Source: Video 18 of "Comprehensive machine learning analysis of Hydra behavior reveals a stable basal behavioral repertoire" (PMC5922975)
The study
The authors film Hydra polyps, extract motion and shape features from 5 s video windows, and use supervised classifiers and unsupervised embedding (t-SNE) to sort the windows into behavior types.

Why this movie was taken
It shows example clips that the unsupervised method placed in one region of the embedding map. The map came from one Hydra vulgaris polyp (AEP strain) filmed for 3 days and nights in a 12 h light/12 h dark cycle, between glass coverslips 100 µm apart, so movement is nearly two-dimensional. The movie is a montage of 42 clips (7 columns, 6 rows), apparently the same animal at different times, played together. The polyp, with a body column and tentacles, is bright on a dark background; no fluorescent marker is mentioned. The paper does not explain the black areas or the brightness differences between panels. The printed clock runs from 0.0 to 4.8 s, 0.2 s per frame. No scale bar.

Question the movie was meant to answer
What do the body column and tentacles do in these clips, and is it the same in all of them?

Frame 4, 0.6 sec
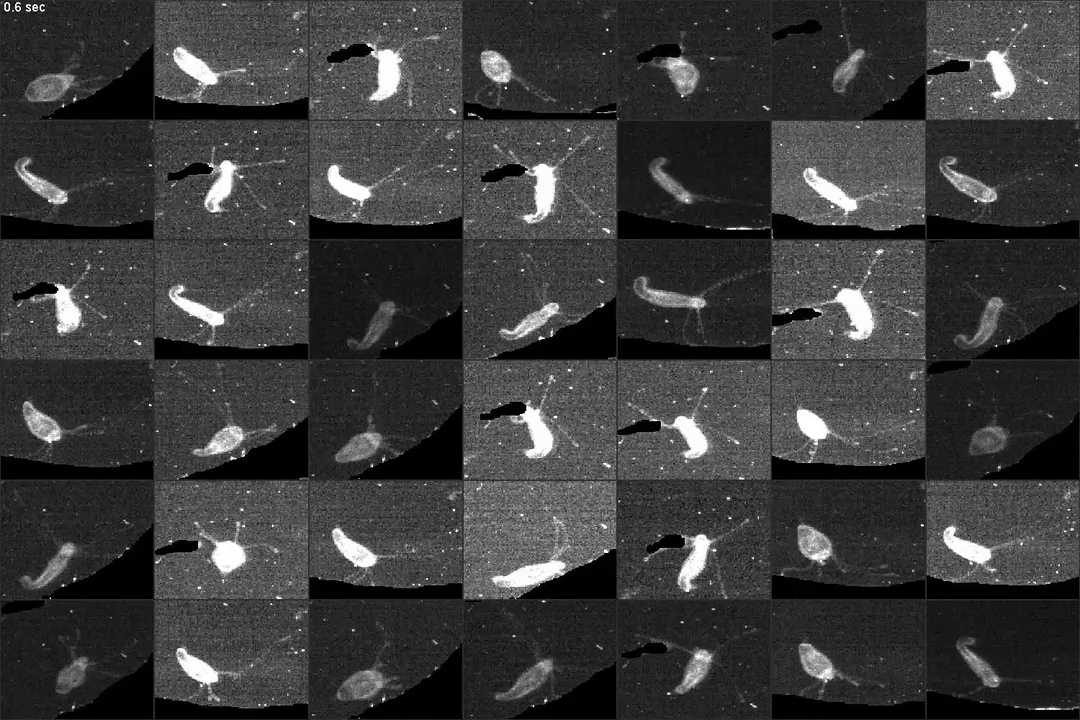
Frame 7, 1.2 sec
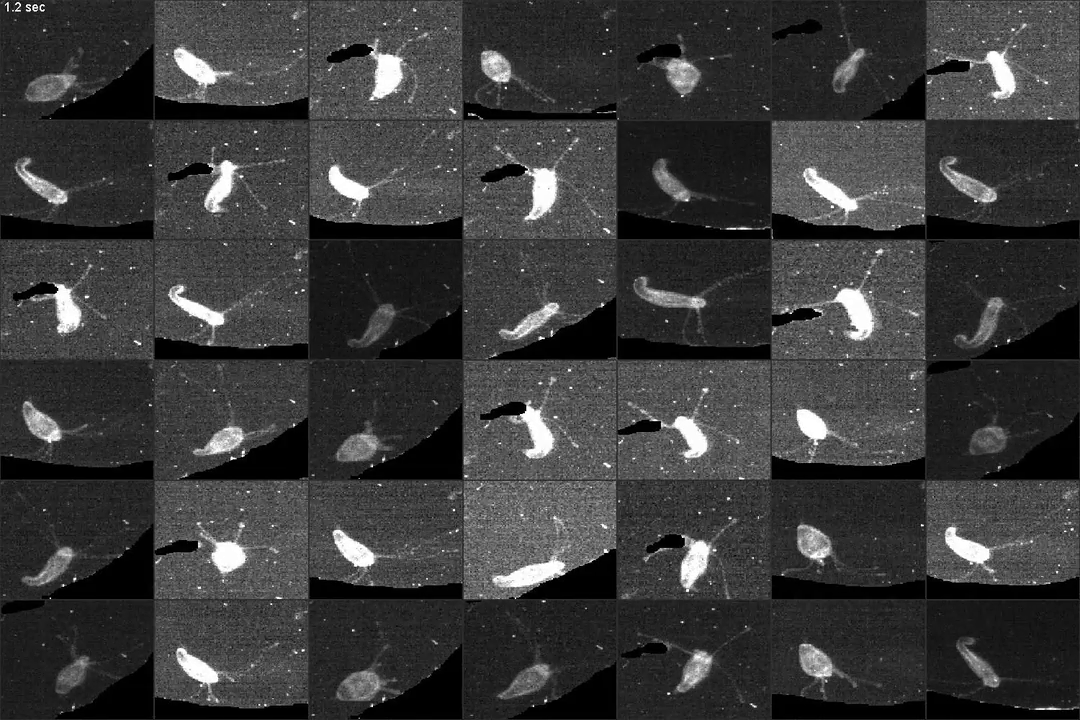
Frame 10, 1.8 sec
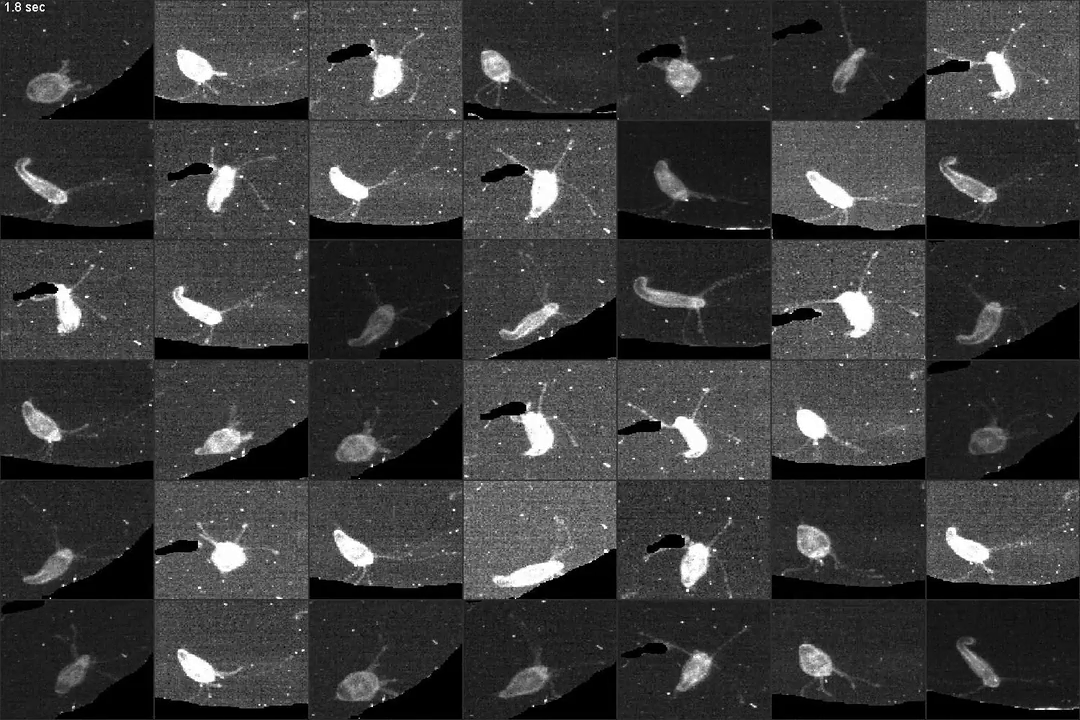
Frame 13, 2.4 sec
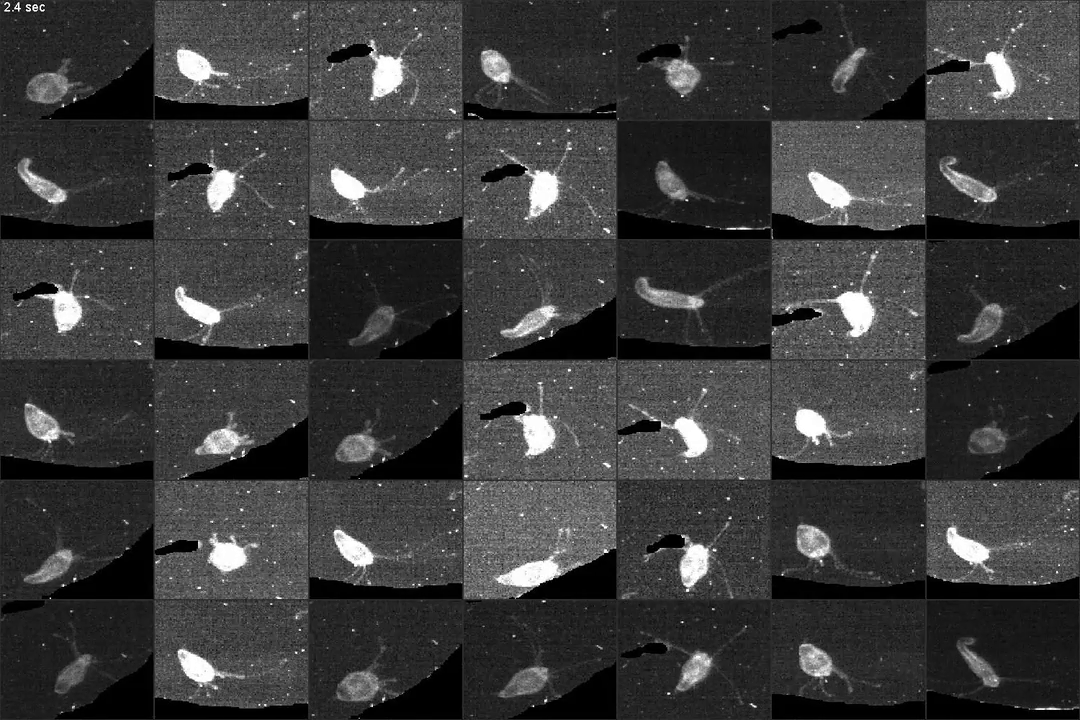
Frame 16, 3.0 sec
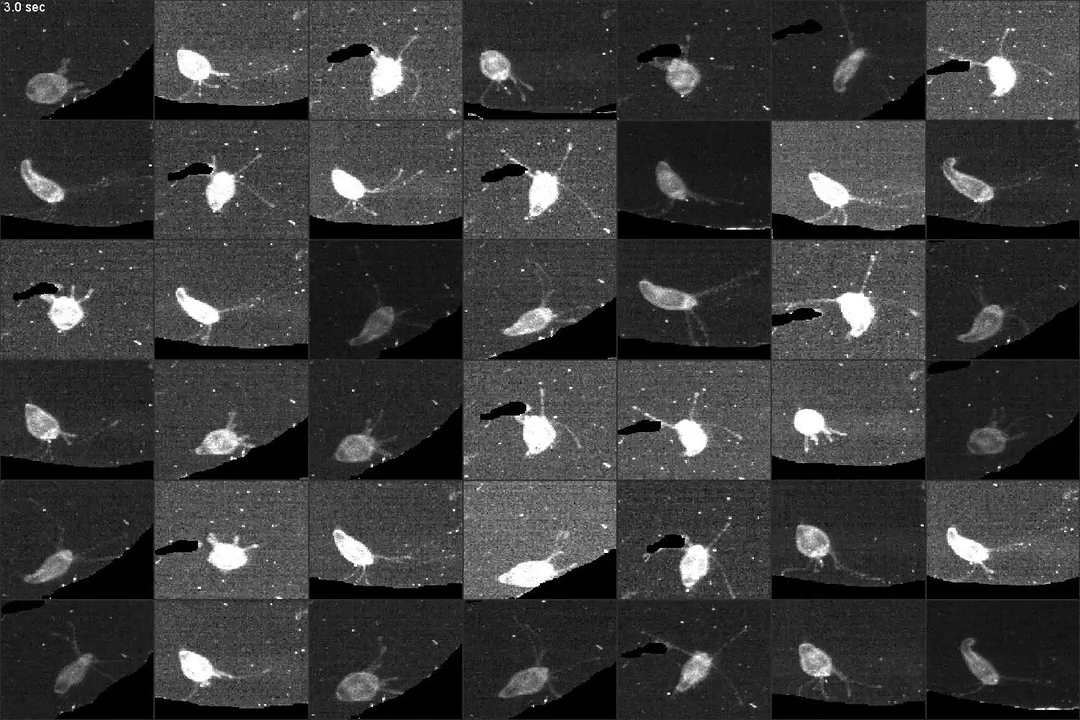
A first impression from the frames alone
Tentacles join a later contraction bout after the column has already shortened. In these clips the column shortens, slows or holds, then shortens again. Long tentacles become short thick stubs mainly in the later bout, within about 0.2-0.6 s and nearly together with the column. A fixed delay between column and tentacle does not fit, because the gap since the first bout ranges from about 1 to over 3 s. Known: Hydra contraction bursts consist of repeated pulses. Inference: successive pulses may facilitate conduction into the tentacles or the pulses may grow stronger, so column muscle would have a lower threshold than tentacle muscle. An independent tentacle circuit that coincides with the later bout remains possible.

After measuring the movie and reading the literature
Hydra tentacles often pull in after the body
In 6 of 42 short clips of one Hydra, and in one film of another recording, most long tentacles stayed out while the body first shortened and then snapped in during a later bout, though some tentacles went with the first bout.

The tests that would settle the cause could not be run: the clips last 5 s, pulse number is unknown, and there is no electrical or calcium record. My automatic tentacle tracing failed and gave no relation with column length. What follows rests on by-eye, unblinded readings.

A Hydra contraction burst is a train of pulses. Do tentacles take part from the start? In 6 of 42 clips the column shortens or is already short, long tentacles stay out, and a later bout turns them into stubs. Five are among the six clips named by the first reader (R1C3, R5C4, R5C6, R6C2, R6C6), and R2C2 is added. The sixth named clip, R3C3, ends too early. In R1C3 the column falls from 63 to 48 pixels near 0.5 s; the lower-right tentacle bows but keeps its length, the upper-right loses about a quarter, and both collapse more than 2 s later. In R6C6 a long tentacle goes from about 52 to 40 pixels, holds, then falls to about 10.

The rule is not strict. The third measured tentacle of R1C3 more than halves in the first bout, and R6C3 shortens strongly in its first visible bout. Of six clips where a detector found two pulses, only three show a tentacle drop at the later one. In R5C6 and R6C6 the column hardly shortens at the later pulse, which weakens the claim that column and tentacles contract together. Another 18 clips start elongated and keep their tentacles after shortening, which is compatible, but no later collapse is seen in them.

Video 5, an animal in an open dish, shows the same order, so confinement is not required. Videos 17 and 19 gave no test.

Graded build-up over successive bouts is the likeliest account, but untested. A separate tentacle circuit remains possible, since the burst circuit is described as absent from tentacles, although muscle activity covers the whole body in bursts. Held tips may add to the early delay, but slack tentacles that wait and then thicken into stubs point to active contraction.

In the passages read, the source paper separates initial from later contractions and does not time tentacles; Figure 5, which shows this experiment, and Figure 1 plot no tentacle measure. The nearest opened paper, PMC8144215, reports foot before body at burst onset. What is left as new is a modest detail: tentacles often join late and unevenly. Classical work that may already report it was not accessible.

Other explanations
1. A separate tentacle circuit firing late in the burst (about 0.2). For: the burst circuit is described as absent from the tentacles, tentacle pulses exist, and the column hardly changes length at the later collapse in R5C6 and R6C6. Against: some column rounding accompanies collapse in R1C3 and R5C4, and muscle calcium is high in the entire body in bursts.
2. Passive mechanics (about 0.15): tips held by drag or adhesion while the base moves. For: tip of R1C3 lower-right stays near (104,104) while the tentacle bows; tips in R4C5 and R6C5 stay near place. Against: bowed tentacles hold for seconds, then collapse into thick stubs; Video 5 was not under coverslips.
3. Selection (about 0.1 as the whole account): clips were chosen as initial contractions, last 5 s, have unknown pulse number, and the named ones were picked because they fit.
4. Image artefact: rejected.

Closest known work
Nearest, opened by keyword: PMC8144215. Same: recruitment differs by region at burst onset, foot circuit alone first, then foot and body together. Differs: no tentacle data, the tentacle line could not be made. Left as new: only the late and uneven joining of tentacles in 6 of 42 clips.
PMC8324302 (opened by keyword): muscle calcium in the entire body in bursts, tentacle region in tentacle pulses; no dependence on pulse number in the passages read.
PMC3882753 (opened by keyword): burst is a rapid series of strong contractions; tentacles were cut off.
PMC7452734 (opened by keyword): tentacle found only in its references.
PMC10942621 and PMC5698334 (opened by keyword): circuits and contraction; no tentacle timing in the passages read.
Older electrophysiology cited in these papers was not read; PMC221173 was not available. It may already describe this, so novelty is not established.

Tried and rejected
Automatic skeleton lengths over 44 pulses gave no relation with column length (Spearman -0.01, P 0.95) or aspect ratio (-0.04, P 0.81); median ratio 0.99 for rounder versus 0.95 for longer columns, P 0.43. This went against my reading, but the overlays show the tracer following mask edges and missing faint tentacles, and it missed visible collapses (R1C1 0.75, R3C1 0.98, R4C6 1.24), so it neither supports nor refutes. The area and reach traces of a check were too noisy. The motion index of a check shows tentacle motion in first bouts too, but cannot tell dragging from shortening; its Video 19 panel failed and was not used. A strict rule that tentacles never join the first bout is rejected (R1C3 upper-left, R6C3).

